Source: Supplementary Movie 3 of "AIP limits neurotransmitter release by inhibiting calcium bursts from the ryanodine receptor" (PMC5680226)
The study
The authors work with the nematode C. elegans and ask what AIPR-1, the worm counterpart of the human protein AIP, does at neuromuscular synapses. They compare single and double mutants of aipr-1, the ryanodine receptor gene ryr-1 (an intracellular calcium release channel) and the calcium channel gene unc-2, using recordings, imaging and behaviour.

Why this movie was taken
It is one of six thrashing movies, one per genotype. This one is ryr-1(e540), a putative null mutant. A single young adult hermaphrodite is on an unseeded agar plate covered with about 60 µl of M9 buffer and had 1 min to recover from transfer. Greyscale stereomicroscope view, single panel, no fluorescent marker. A motorised stage automatically keeps the worm near the centre, so the background may shift. The assay was recorded at 15 frames per second for 1 min; this file has 150 frames, and its exact time span and scale are not stated. A thrash is counted as one head bend toward one side of the body axis.

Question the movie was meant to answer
How does a worm of this genotype move in liquid, and how often does its head bend from side to side?

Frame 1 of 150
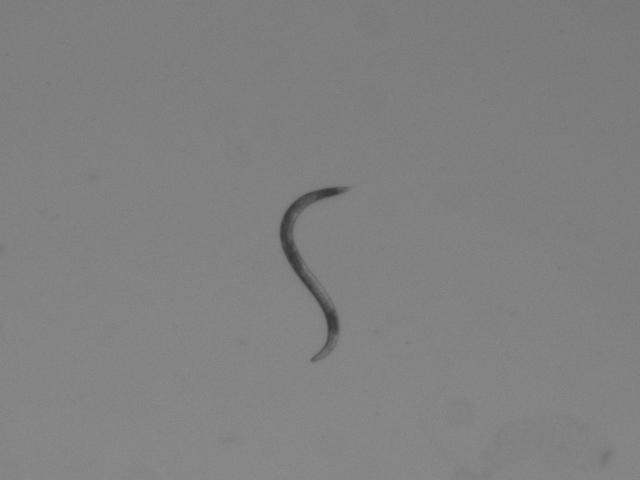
A swimming worm is driven by a simple neuromuscular loop. Cholinergic motor neurons excite body-wall muscle on one side, while GABAergic neurons relax the opposite side. The bend alternates and normally travels from head to tail, and in wild-type worms placed in liquid this gives fast thrashing at roughly one and a half to two full cycles per second. At each synapse, calcium entering through UNC-2 channels triggers vesicle release. RYR-1 lets internal stores add calcium, both in nerve terminals and in muscle, where it amplifies the signal for contraction. This animal lacks functional RYR-1, so the movie asks how well the loop runs without that store release; a deficit could arise in nerve, muscle or both.

The worm is holding opposing bends: the head end, probably the blunt lower tip with the paler pharyngeal region ahead of the dark gut, curves one way, while the mid-to-rear body curves the other and ends in a fine, tapering tail. Muscles on opposite sides must therefore be shortened at different points along the body, so the mutant can still make patterned contractions and is not limp or paralysed. Swimming is often described as a series of C-shaped bends, but the paper's wild-type worm also carries a second, opposing curve in many frames, so this S may be one phase of a normal stroke; one frame cannot give rate or direction.

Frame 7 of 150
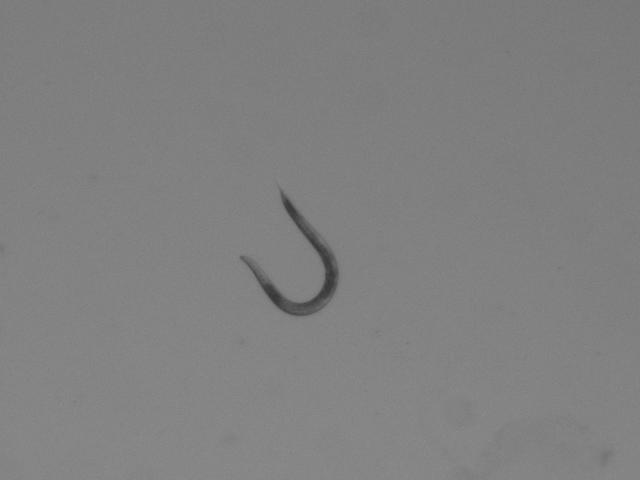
The motor circuit is passing one bend from head to tail. The curve that began just behind the head deepens and moves into the mid-body, while the older, opposite bend shrinks and runs off the tail, turning the S into a single deep U. This confirms that the S was a passing phase and that the blunt, paler end is the head. In other work, B-type motor neurons sense bending of the body ahead and excite muscle on the same side, a relay that probably carries the wave here.

Without RYR-1, muscle can still shorten strongly and in sequence, so calcium entry across the plasma membrane, probably including EGL-19 channels in muscle, must be enough for a deep bend. The head has now straightened and its tip turns slightly outward, perhaps the start of the opposite bend. If these frames are 1/15 s apart, six intervals (0.4 s) have not completed a head reversal, which hints at slow cycling but is too little to give a rate.

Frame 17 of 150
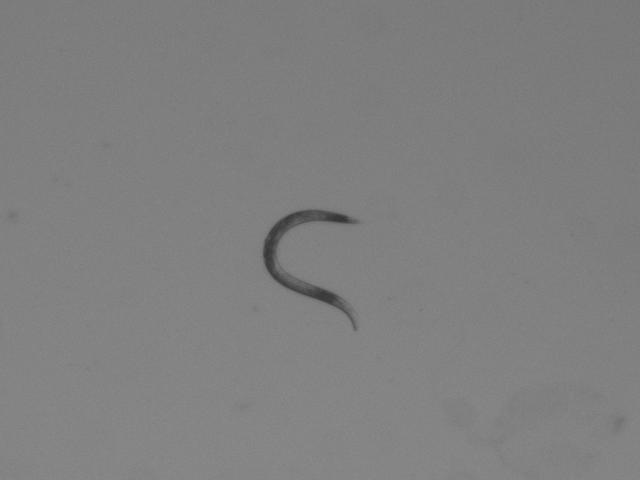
The motor circuit completes one side-to-side switch and begins the next. The head swings over to the side opposite the old bend, and that new curve deepens behind the pharynx and moves into the mid-body as the old one fades through the rear. By now the U has become a C of opposite sense, and the head is already bending back again. Both dorsal and ventral muscle can therefore contract deeply and let go in turn without RYR-1.

The straight-headed U at frame 7 has its near mirror image at frame 15, so half a cycle takes about eight frames. If frames are 1/15 s apart, that is roughly 0.5 s, or about one full cycle per second, slower than typical wild type and supporting the earlier hint. The wave itself is orderly, so the loss probably affects timing more than coordination. Weaker transmitter release or slower muscle calcium handling could each explain it; posture cannot separate them.

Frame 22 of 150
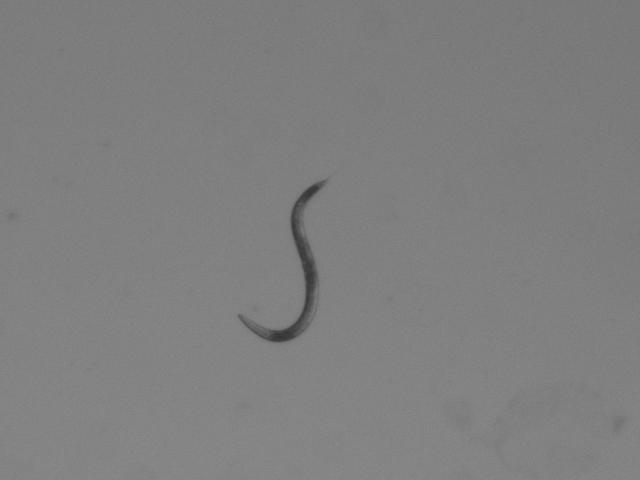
The motor circuit launches the return stroke, giving a second clear head bend, opposite to the last. The head hooks over within two or three frames, then the new curve grows from the pharyngeal region into the anterior gut, while the older opposite bend moves from mid-body into the rear and shrinks. Head motor neurons such as SMD and RMD probably start this swing, and the body motor neurons then relay it, so the new bend begins before the old one has left.

Anterior muscle on one side is therefore shortening while posterior muscle on the other is still bent. This ordered lag argues against a large loss of head-to-tail coordination without RYR-1. The animal is still in an S seven frames after its last straight-headed U, so an eight-frame half cycle remains plausible, but this partial stroke cannot refine the rate. Nor can it tell whether nerve or muscle sets the pace.

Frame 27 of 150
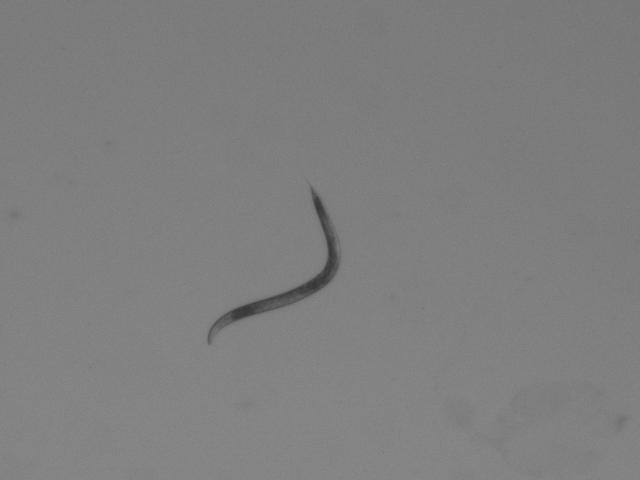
The motor circuit finishes this stroke and starts the next head reversal. The anterior curve deepens into a straight-headed U while the older opposite bend runs off the tail. By frame 26 the head and anterior gut region have unbent, and by frame 27 the pharyngeal region curves to the other side, leaving the main bend behind mid-body.

Anterior muscle on the inner side must therefore relax as opposing head muscle shortens. Head motor neurons, with GABAergic RME cells that limit head bending in other work, probably time this handover. The change between frames 25 and 26 is about twice the size of its neighbours, just like the one between frames 10 and 11, so a frame is probably missing and the unbending is less abrupt than it looks. The same unbending took two ordinary steps at frames 7–9, which still argues against severely slow muscle relaxation without RYR-1.

The straight-headed U of frame 7 returns around frame 25, so this half cycle took nearer ten frames than eight. At 15 frames per second, a full cycle would last about 1.2 s, or roughly 0.8 cycles per second, slightly slower than my first estimate. The slow rhythm still does not separate nerve from muscle.

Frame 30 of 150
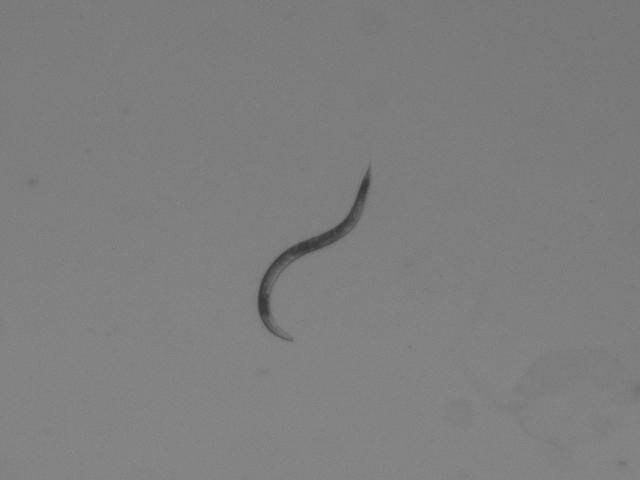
The motor circuit builds its third clear head bend and relays it backward. The curve that began at the pharynx deepens evenly over these three frames and reaches the anterior gut, so the front half becomes a hook, while the older opposite bend moves from mid-body into the rear and flattens.

Anterior muscle on the new inner side is therefore still shortening as rear muscle on the other side lets go. In other work, worm body-wall muscle fires calcium action potentials carried by EGL-19 (PMC11781704), and RYR-1 is thought to shape the calcium signal. Here, bursts of such spikes probably sum to deepen the bend without store release. As the rear muscle relaxes, the elastic cuticle and pressurised body probably help it straighten.

Successive head reversals have come roughly nine frames apart, about 0.6 s at 15 frames per second, which fits a regular but slow rhythm.

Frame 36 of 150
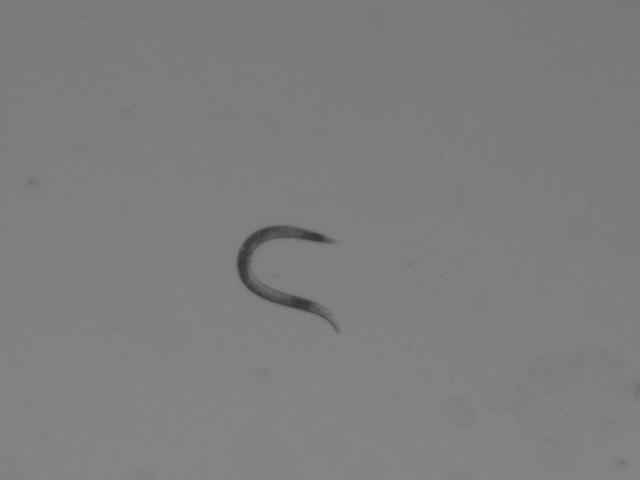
The motor circuit carries the third bend into the mid-body and starts the fourth head swing. The curve deepens behind the pharynx until frames 33–34, when the worm is a straight-headed U and the opposite rear bend has run off the tail. The pharyngeal region then flips outward over frames 34–36 while mid-body muscle stays shortened, so head motor neurons again switch sides before the body has finished its stroke.

This U matches the one near frame 15, and the opposite U recurred from frame 7 to about 25, so each side repeats every 18 or 19 frames. At 15 frames per second that is about 1.2 s per cycle, or roughly 1.6 head bends per second. The rhythm without RYR-1 therefore looks slow but steady, arguing against intermittent pausing so far.

This reversal unfolds over two even steps, so head muscle on the inner side can let go in roughly 0.15 s without store release. Proprioceptive feedback may help time the switch, but posture cannot show it.

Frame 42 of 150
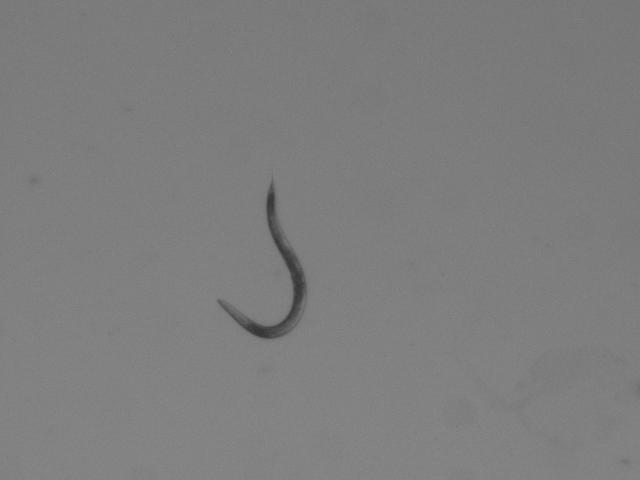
The motor circuit carries the fourth head bend backward as the third one leaves. At frame 36 only the pharyngeal region has switched sides. By frames 38–40 the worm is an S, and by frame 42 the new bend spans the anterior gut and reaches mid-body, with a weak remnant of the old one near the tail. Mid-body muscle that was tightly shortened straightens within two or three frames, so it can drop its calcium and tension without RYR-1. GABA release onto that side, SERCA pumping and elastic recoil probably all help.

The head has stopped curving and lies straight, which usually comes just before the next reversal here. This fits the 18–19-frame cycle.

Posture changes about twice as much between frames 40 and 41 as in neighbouring steps, as it did at 10–11 and 25–26. The exact 15-frame spacing points to one missing frame in each block of 15 rather than sudden muscle events, so true intervals could be up to about 7% longer than counted, a small correction to the 1.2 s cycle.

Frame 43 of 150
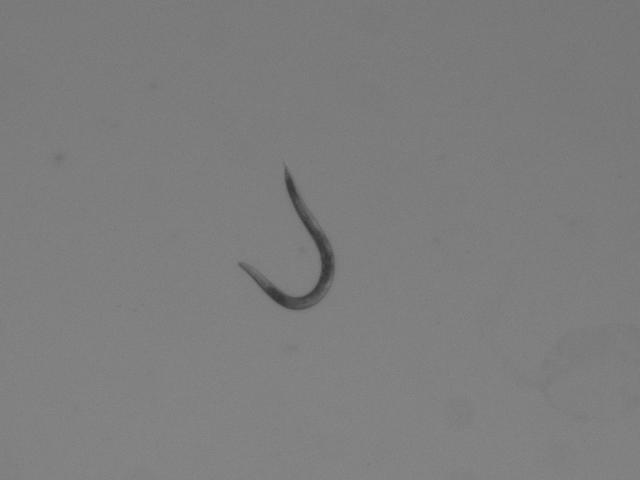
The motor circuit brings the fourth stroke to its peak and has not yet started the next head reversal. Mid-body muscle on the inner side shortens a little further, drawing head and tail toward each other and completing the straight-headed U. The rear muscle has nearly released the previous bend, leaving only a slight curve near the tail. The pharyngeal region stays straight, so head muscle on the two sides is probably close to balanced while the body finishes its bend. In other work, motor neurons sense this curvature, and that feedback may help trigger the coming switch.

The worm has returned to the U last seen on this side near frame 25, 18 frames ago. This supports a regular rhythm without RYR-1. One step this small adds nothing on whether nerve or muscle sets the pace.

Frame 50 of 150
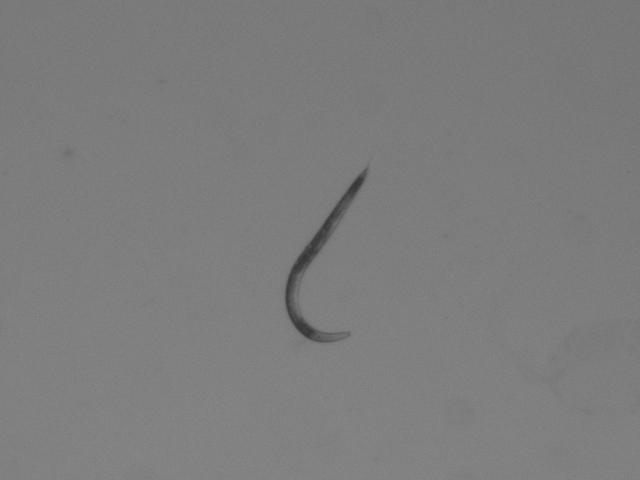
The motor circuit fires the fifth head swing as soon as the fourth stroke peaks. The pharyngeal tip turns outward at frame 44 and hooks over by frame 45 while the mid-body is still bent. By frame 47 the mid-body has nearly straightened, and by frame 50 the new curve spans the anterior gut toward mid-body. Head muscle on the new side thus shortens before the body muscle opposite lets go, again suggesting that head motor neurons lead.

The old bend weakens as it moves rearward and leaves the tail half almost straight. Posterior drive need not be weak to explain this: early in the movie bends shrink toward the tail to about half their anterior depth, and they do the same in the paper's wild-type worm.

Head reversals from frame 7 to 44 average about nine frames apart, so this rhythm stays regular without RYR-1 and shows no sign of fatigue yet. At 15 frames per second that is about 1.6 head bends per second, or slightly fewer if frames are missing.

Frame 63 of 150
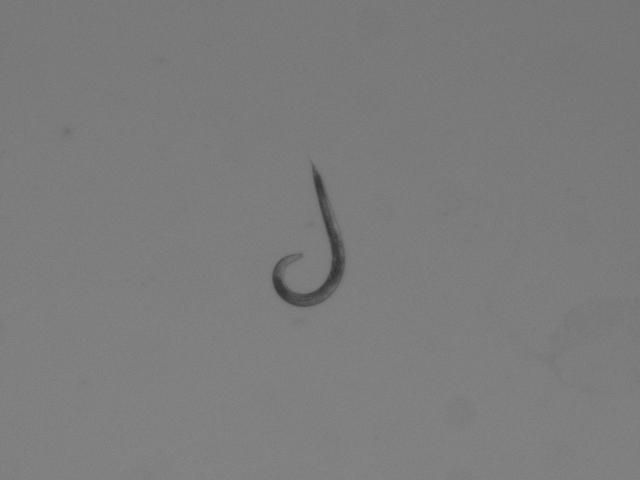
The motor circuit makes its sixth head swing on time, but then holds this stroke longer and deeper than before. The fifth bend peaks as a straight-headed U near frame 52, and the pharyngeal tip has turned outward by frame 54, about ten frames after the last reversal. The head then hooks over as the old bend retreats through the rear.

By frame 63, some nine frames into the stroke, the bend has reached mid-body, yet the pharyngeal region is still curled strongly inward. Earlier strokes had straightened the head or begun reversing by this point, so this is the first clear departure from the regular rhythm I described. Head muscle is evidently kept shortened on one side, perhaps by prolonged head motor neuron drive or weak opposing drive. It could also be a steering turn, which normal worms make too, so one long stroke cannot be blamed on losing RYR-1. Such deep curling does argue against a simple lack of contractile strength.

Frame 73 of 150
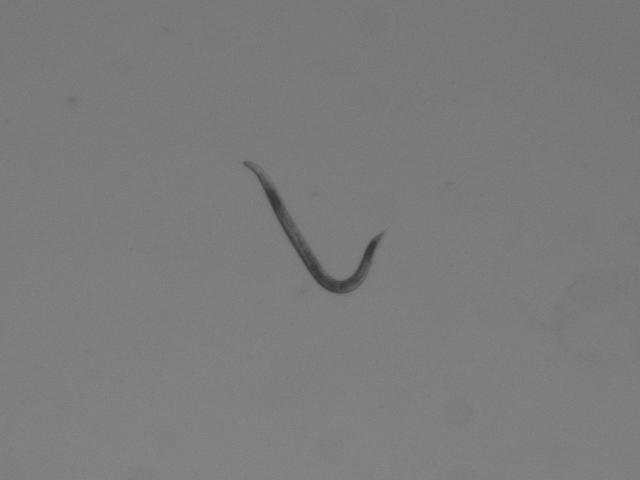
The motor circuit turns the prolonged stroke into an omega-like turn, then lets the head go. Anterior muscle on the inner side keeps shortening until the head meets the mid-body at frames 65–66. The bend then travels rearward, and the head crosses the tail at frame 68 before the front half opens into a U by frame 70. The worm's head now points back alongside its tail, which favours the steering turn I suggested over a failed stroke. In other work, SMD and RIV neurons drive such turns, often after a reversal, though no backing up preceded this one.

Without RYR-1, muscle can therefore sustain near-maximal bending and still release in sequence. The pharyngeal tip turns outward by frames 70–73, beginning the seventh head swing some 16–18 frames after the sixth, almost double the usual interval. This turn lowers the thrash count without showing that the basic rhythm has slowed.

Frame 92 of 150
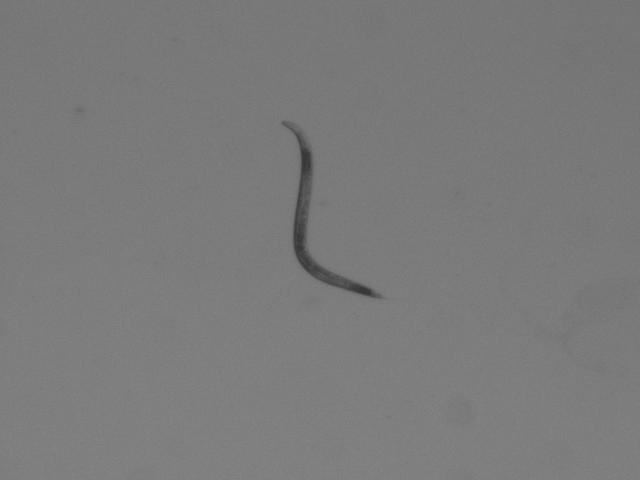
The motor circuit goes straight back to its regular rhythm after the turn, making two full head swings and starting a third. The seventh swing curls the pharyngeal region to the new side by frame 76, and that bend reaches mid-body by frame 79 as the old one shrinks toward the tail. The head hooks back for the eighth swing by frame 83. That stroke becomes a straight-headed U at frames 87–88, and by frame 92 the ninth swing has begun while the old bend sits in the rear.

The eighth stroke bends the same side as the turn, yet the head releases on time, so strokes to that side are not always prolonged. This supports a discrete steering command, perhaps a transient input to head motor neurons, over faulty muscle relaxation. Reversals near frames 70–73, 79–80 and 89 are again roughly nine frames apart, about 1.6 head bends per second if frames are 1/15 s. The deep turn thus left no obvious fatigue without RYR-1.

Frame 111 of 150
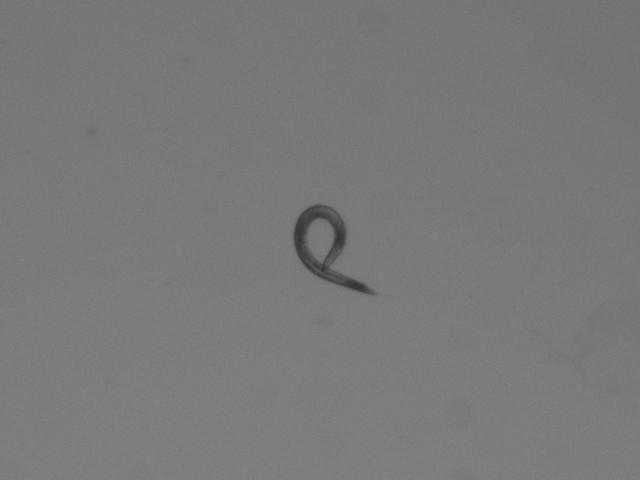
The motor circuit completes the ninth swing, then turns the tenth into a second deep omega-like turn. The ninth bend reaches mid-body by frame 98 but closes less far than earlier strokes and stays an open bend, and by frame 101 most of the body is nearly straight, with the pharyngeal tip already curling to the other side. The tenth swing therefore starts on time, about ten frames after the ninth. Anterior muscle on that side then keeps shortening, and the head tip touches the posterior body at frame 110.

This turn is on the same side as the first and closes on the same schedule, some 11 frames after its head swing began. The eighth stroke released normally, but both turns favour one side. Omega turns are usually ventral in other work, so SMDV and RIV neurons probably add the extra drive, though I cannot identify the ventral side here. Repeated turns may lower the thrash count, but only comparison with other genotypes could link them to RYR-1.

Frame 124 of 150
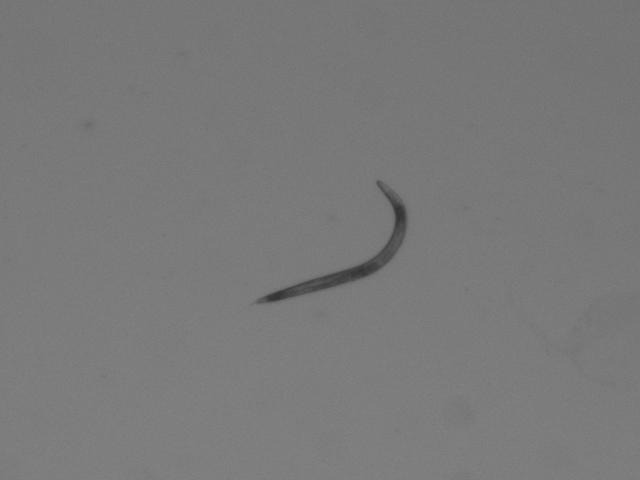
The motor circuit releases the second deep turn and swings the head to the opposite side. The closed loop slides rearward until head meets tail at frame 113. It then opens to a U by frame 115 and to a shallow rear bend by frame 117, so strongly shortened muscle can release within a few frames without RYR-1. Relaxation, opposing contraction and recoil of the cuticle probably all contribute.

This handover differs from earlier ones: the body is almost straight by frame 120, with only the head tip curving, whereas the head usually reverses over a bent mid-body. The circuit perhaps paused briefly. The eleventh swing then hooks the pharyngeal region by frame 122 and reaches mid-body by frame 124, showing that drive to the other side remains strong.

This swing begins about 18 frames after the tenth, as after the first turn. Ten intervals now average roughly 11 frames, or about 1.35 head bends per second at 15 frames per second, against 1.6 outside turns.

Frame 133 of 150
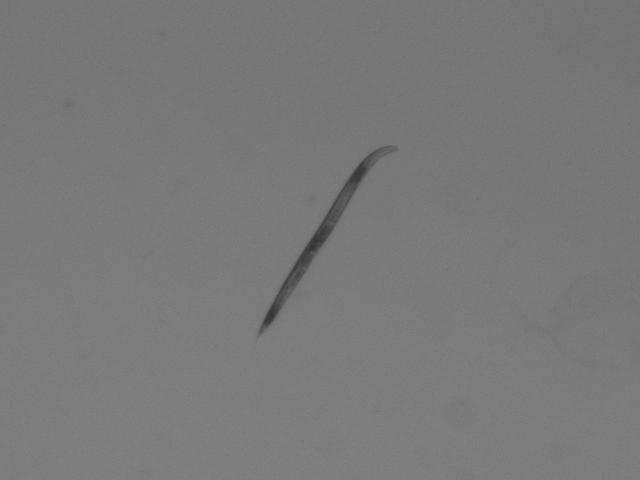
The motor circuit finishes the eleventh stroke and starts the twelfth head swing on time, but the new bend is slow to spread. The eleventh bend peaks at frame 126 as an open U, shallower than most early strokes, and by frame 127 the pharyngeal tip is turning outward, roughly nine frames after that swing began, so the usual interval returns after the turn. The old bend moves a little rearward, then mostly flattens in mid-body and is gone by frame 131. Mid-body muscle can thus release in about four frames without RYR-1, probably helped by elastic recoil.

At frame 133 only the head is hooked and the body is nearly straight, whereas earlier curves had reached the anterior gut about six frames after reversal. Body motor neurons may be lagging the head, or opposing muscles may be briefly balanced. A similar straight posture around frame 120 therefore need not be a pause specific to leaving a turn. This swing is on the side of both turns, and the tenth also began from a nearly straight body, so another turn is possible.

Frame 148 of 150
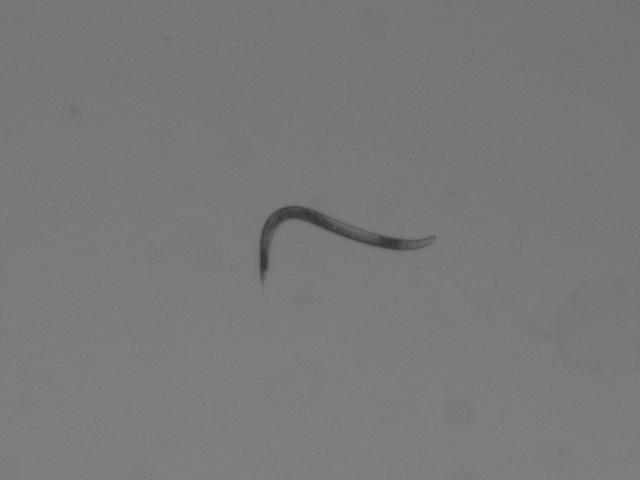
The motor circuit carries the twelfth swing into a deep hook but stops short of the full turn I thought possible, then starts the thirteenth. The bend barely grows until frame 135, then spreads through the anterior gut and is tightest at frame 143, with the head pointing back toward the rear body without touching it. By frame 145 the pharyngeal tip has turned outward, and by frame 148 the anterior half has unbent, leaving the bend in the rear. The delay therefore lies mainly in building the bend, not releasing it, perhaps because motor drive ramped up slowly.

This interval lasted about 18 frames, so long strokes are not confined to closed turns. All three favour one side, so intermittent, side-biased drive explains them better than uniformly slow muscle. It does not explain why even the regular strokes take nine or ten frames. Twelve intervals average 11–12 frames, about 1.3 head bends per second at 15 frames per second.

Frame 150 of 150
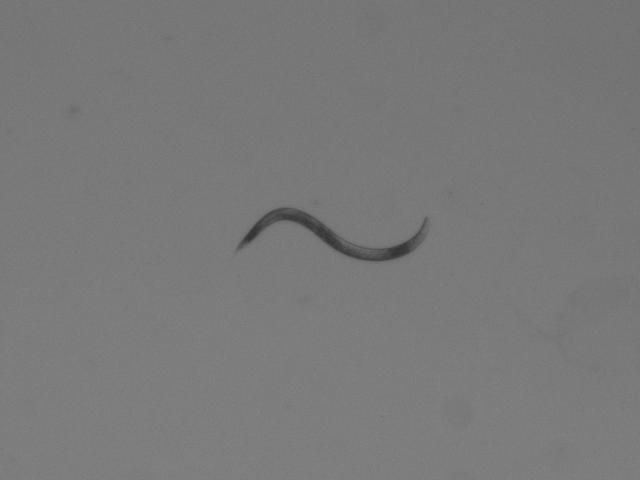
The motor circuit relays the thirteenth head bend into the body on the usual schedule. Over these two frames the curve deepens at the pharynx and spreads through the anterior gut, while the old bend in the rear opens out, leaving an S. Front muscle on one side is therefore shortening as rear muscle on the other lets go. Only about five frames after the reversal, this bend is well established, unlike the slow-building twelfth, so that delay was intermittent.

The movie shows that, without RYR-1, this worm still contracts deeply and passes bends from head to tail with no obvious fatigue. It makes about 13 head swings in 150 frames, or roughly 1.3 per second at 15 frames per second. The paper's wild-type worm makes about 40 in a file of the same length, one every 3.5 frames, so this animal thrashes at about a third of that rate. Its three long strokes account for only part of the deficit: its regular strokes still take nine or ten frames. Weaker transmitter release and altered muscle calcium could both slow the stroke; posture cannot separate them.

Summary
The worm swims by alternating muscle contraction. Head motor neurons probably start each bend, and body motor neurons, cued by curvature ahead, probably relay it tailward. Without RYR-1, calcium entering across the plasma membrane, plus any other stores, must still support transmitter release and contraction. Early on (frames 7–54), the head reversed about every nine frames, usually before the previous bend had left the body. From frame 54 the sixth stroke lasted 16–18 frames and closed into an omega-like turn (frames 65–68). Regular strokes resumed until about frame 99, when the tenth made a second turn, closed from frame 110. The twelfth stroke, from about frame 126, built slowly into a deep hook by frame 143 without closing. The thirteenth was passing into the body at frame 150. At 15 frames per second, the usual interval is 0.6 s and the movie lasts about 10 s. Deep bends formed and released throughout, with no obvious fatigue.

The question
Largely answered for this animal. It swims with ordered head-to-tail bends (frames 1, 27, 150), broken by prolonged one-sided strokes (frame 111). Its head made about 13 swings in 150 frames, with reversals near frames 7, 16, 25, 34, 44, 54, 71, 79, 89, 99, 117, 126 and 144. That is about 1.3 per second at 15 frames per second, or 1.6 outside long strokes. The paper's wild-type worm makes about 40 swings in a file of the same length, about 4 per second, so this worm runs at roughly a third of that rate. One step in every 15 is doubled (10–11, 25–26, 40–41 and so on), with the same spacing in the wild-type and double-mutant files; a regularly skipped frame would lower the rates by at most 7% and leaves the comparison intact. In other work, null mutants of the same gene, there called unc-68, also thrash slowly (PMC7644089). One worm per genotype cannot show how much slowing comes from RYR-1 loss, or whether nerve or muscle is responsible.

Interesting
First, all three long strokes bent to the same side: three of six strokes that way, none of six the other. This could mean ventral turning commands or unequal dorsal and ventral drive. Wild type also closes one deep bend in its movie, so turning itself is not peculiar to the mutant. Confidence is low, because the numbers are small and the sides unidentified. Scoring many worms with the vulva visible, then silencing SMDV and RIV, would test it.

Second, this worm is slow but not shallow. Its early strokes bend the body through about 165°, against about 105° in wild type, while the wave has the same length, about 1.5 body lengths. Swimming gait therefore looks preserved, and the fault may lie in how quickly each stroke builds or is switched rather than in maximum contraction. The aipr-1 ryr-1 double mutant is also slow and deep. Confidence is moderate for the shape and low for the cause. Neuron- or muscle-specific RYR-1 rescue, scoring both rate and bend depth, would test it.

Third, the twelfth bend stayed confined to the head until frame 135, then spread. Head and body drive may briefly uncouple. Confidence is low from one event. Simultaneous calcium imaging of head motor neurons, B-type neurons and muscle could locate the delay.

